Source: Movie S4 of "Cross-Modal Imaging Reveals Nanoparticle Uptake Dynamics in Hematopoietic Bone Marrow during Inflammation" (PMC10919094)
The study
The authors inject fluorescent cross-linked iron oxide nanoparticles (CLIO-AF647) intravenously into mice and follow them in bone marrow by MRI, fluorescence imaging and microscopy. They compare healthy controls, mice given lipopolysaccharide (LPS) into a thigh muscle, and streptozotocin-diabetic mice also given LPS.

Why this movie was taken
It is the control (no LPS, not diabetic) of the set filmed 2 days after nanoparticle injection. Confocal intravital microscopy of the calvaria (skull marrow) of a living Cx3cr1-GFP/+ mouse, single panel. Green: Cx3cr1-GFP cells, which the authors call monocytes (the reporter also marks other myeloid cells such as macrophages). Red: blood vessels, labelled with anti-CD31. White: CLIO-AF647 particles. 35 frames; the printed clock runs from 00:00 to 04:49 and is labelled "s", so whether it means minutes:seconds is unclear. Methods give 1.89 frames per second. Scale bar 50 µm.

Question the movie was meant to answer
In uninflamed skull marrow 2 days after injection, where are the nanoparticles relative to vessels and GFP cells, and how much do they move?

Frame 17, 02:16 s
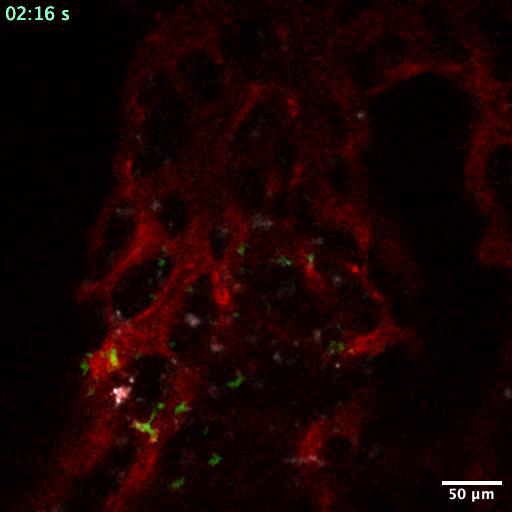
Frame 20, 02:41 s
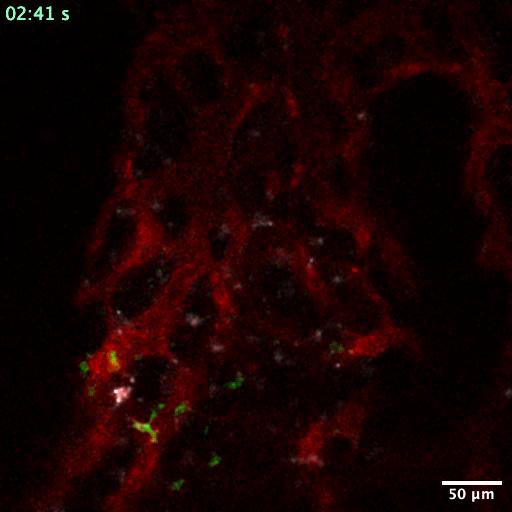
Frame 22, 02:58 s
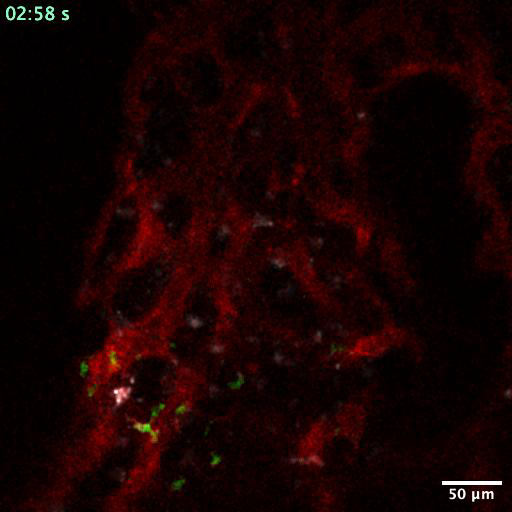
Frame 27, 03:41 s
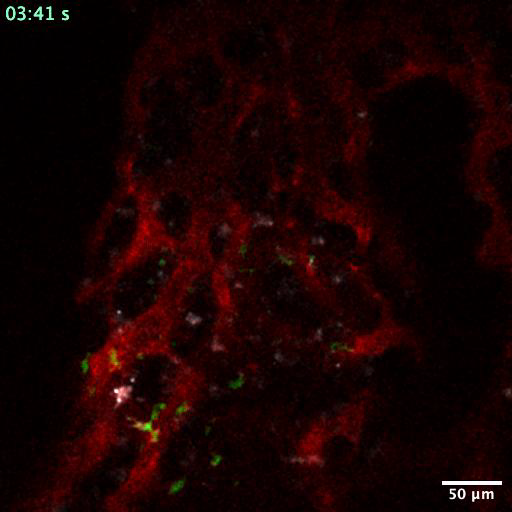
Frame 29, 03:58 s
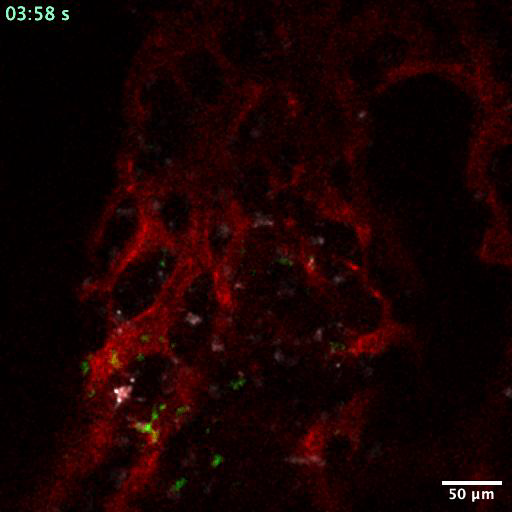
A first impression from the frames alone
CLIO and CD31 repeat a GFP disturbance about 25 s later, in the same order on loss and on return. Seen: GFP cells here are nearly gone by 02:33 and back by 03:15. CLIO grains at the oval island edge and the right central vessel fade by 02:58 and return by 03:41. The CD31 vessel node and oval island borders weaken around 02:50-02:58 and sharpen again near 03:41. The delay is roughly three frames both ways, and both absences last about 40 s. Inference: recording channels in turn within one 8.5 s frame should give less than one frame of delay. A fixed depth offset between channels should reverse the order when tissue returns by the same path. A time offset between channels in the assembled movie, or a slow one-way tissue excursion, fits better. A 40 s absence is also long for a single breath, so the breathing explanation in the notes is weak here. The consequence is biological: same-frame overlap of GFP and CLIO may not be simultaneous. Other episodes fit only partly (GFP at 00:25-00:42 then CLIO dimming at 00:51; GFP at 01:42 then CD31 and CLIO changes at 01:50-01:59), and the CD31 shift at 01:25 has no clear GFP precursor.

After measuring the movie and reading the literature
Many frames of control movie are cross-fades
In this uninflamed control movie about half of the vessel-channel frames (17 of 35) fit straight cross-fades between other frames, and the particle channel is cross-faded at different places, so the 25-second lag between colours is most likely a product of movie processing plus brief tissue motion rather than marrow behaviour.

The movie asks where nanoparticles sit relative to vessels and Cx3cr1-GFP cells in quiet skull marrow, and how much they move. The first reader saw GFP cells vanish, then particles and vessels fade about 25 s later and return in the same order. What cannot be tested here comes first: there are no raw files, timestamps or processing notes, so the origin of the processing and the kind of motion stay open.

The late episode is real in the pixels. GFP is lost around frames 19-23, CD31 is worst at 23 and CLIO is disturbed at 22-26, with best lags behind GFP of +2 and +3 frames. It is not a rule: of 3 GFP disturbances that can be followed, 1 has the +3 lag, 1 is simultaneous and 1 is about +1.

Disturbances fill horizontal scan bands, 17 in all. That suggests a brief jerk or focus shift while the beam crossed those rows; a breath is likely but not shown.

Many frames also do not look independent. In CD31, 17 of 35 fit linear cross-fades, with the same anchors in both row halves; frames 19-22 lie at 0.21, 0.41, 0.59 and 0.79 between 18 and 23, and 24-27 equally well between 23 and 28. In CLIO, 9 of 35 fit (5 at the strict setting), around other anchors: 1 and 4, 15 and 18, 20, 24 and 26. The same test finds none in 3 of 3 sister movies apart from one marginal frame (S2, S5, S6); S1 and S3 were not put through it.

So one disturbed CD31 image at frame 23 becomes a 40 s weakening, and disturbed CLIO images at 24 and 26 a slow particle fade. That the lag follows from different surviving images per channel is inference. Three results weaken it. GFP, the leading channel, has anchors that disagree between row halves, and its late loss is not a simple fade. Noise signatures align across channels at zero lag, perhaps by compression leakage (untested). Duration does not significantly track blending (p=0.12, n=17).

The reader was right that same-frame overlap may not be simultaneous and right to suspect assembly; a constant offset does not fit, and the 40 s CD31 and CLIO absences do not rule out a brief motion.

The paper reports no interpolation, and Figure 8 and Figure S4 do not show it. The nearest paper opened, PMC3543396, deals with rejecting motion-damaged frames. The finding is an artefact; its use is a caution against measuring speed or overlap on the blended frames of this file.

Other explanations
1. Slow one-way tissue excursion, with channels focused at different depths: gives a delay in the same order both ways. For: the late GFP absence lasts 3-4 frames and is not a clean two-anchor fade. Against: straight-line CD31 and CLIO changes with kinks, shared noise in tissue-free areas, limits at scan rows. 15%. 
2. Constant time offset between channels in the assembled movie: against, only 1 of 3 testable GFP bands has the +3 lag, and noise signatures align at lag 0. Under 5%. 
3. Aliasing of breathing against channel-by-channel scanning: can in principle turn sub-frame offsets into multi-frame lags, so the reader's 'less than one frame' argument is not strict. Channel order is unpublished, so untested; a drifting band is not seen in the late episode, where bands stay put. 15% as contributor. 
4. Running average: predicts constant noise and no kinks; noise instead peaks at CD31 f1, f11, f14, f16, f18, f23. However the noise-correlation decay in f1-6 (0.81,0.62,0.43,0.26,0.12) resembles one. 5%. 
5. Inter-frame codec copying: not cleanly tested (block-repeat output truncated); linear weights are not block copying. 3%. 
6. Real biology (cells leaving, particles released): structures return in place across a full-width band. Under 1%.

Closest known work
Nearest opened: PMC3543396 (passages), which removes motion-corrupted intravital frames using a reference channel and offers averaging and Kalman filtering. Same: motion-damaged frames and frame-level repair. Different: in the passages read it does not describe linear gap-filling or a false lag between channels. PMC7187339 (opening passages): review of intravital motion artefacts; same cause, nothing on cross-faded frames in the part read. PMC3984138 (abstract only): non-simultaneous two-channel imaging complicates association measurements; same consequence, other mechanism. PMC6037484 (abstract only): motion correction. What is left as new is only a quality note on this one file; 4 searches are not an exhaustive search.

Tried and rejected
Aliasing of periodic breathing was my first model after the row maps; demoted because late bands stay put and frames share noise. Running average tested by noise level and linear weights. Constant channel offset tested by cross-correlation in halves: failed. GFP f18-23 cross-fade: failed (r2 near 0). Duration against local blending: not significant (p=0.12, n=17). Noise signature across channels: aligned at lag 0, against channel-specific anchors unless red noise leaks. Codec copying: not resolved. Keyframe test on S1 and S3: not run. Lag test in sister movies: not run.

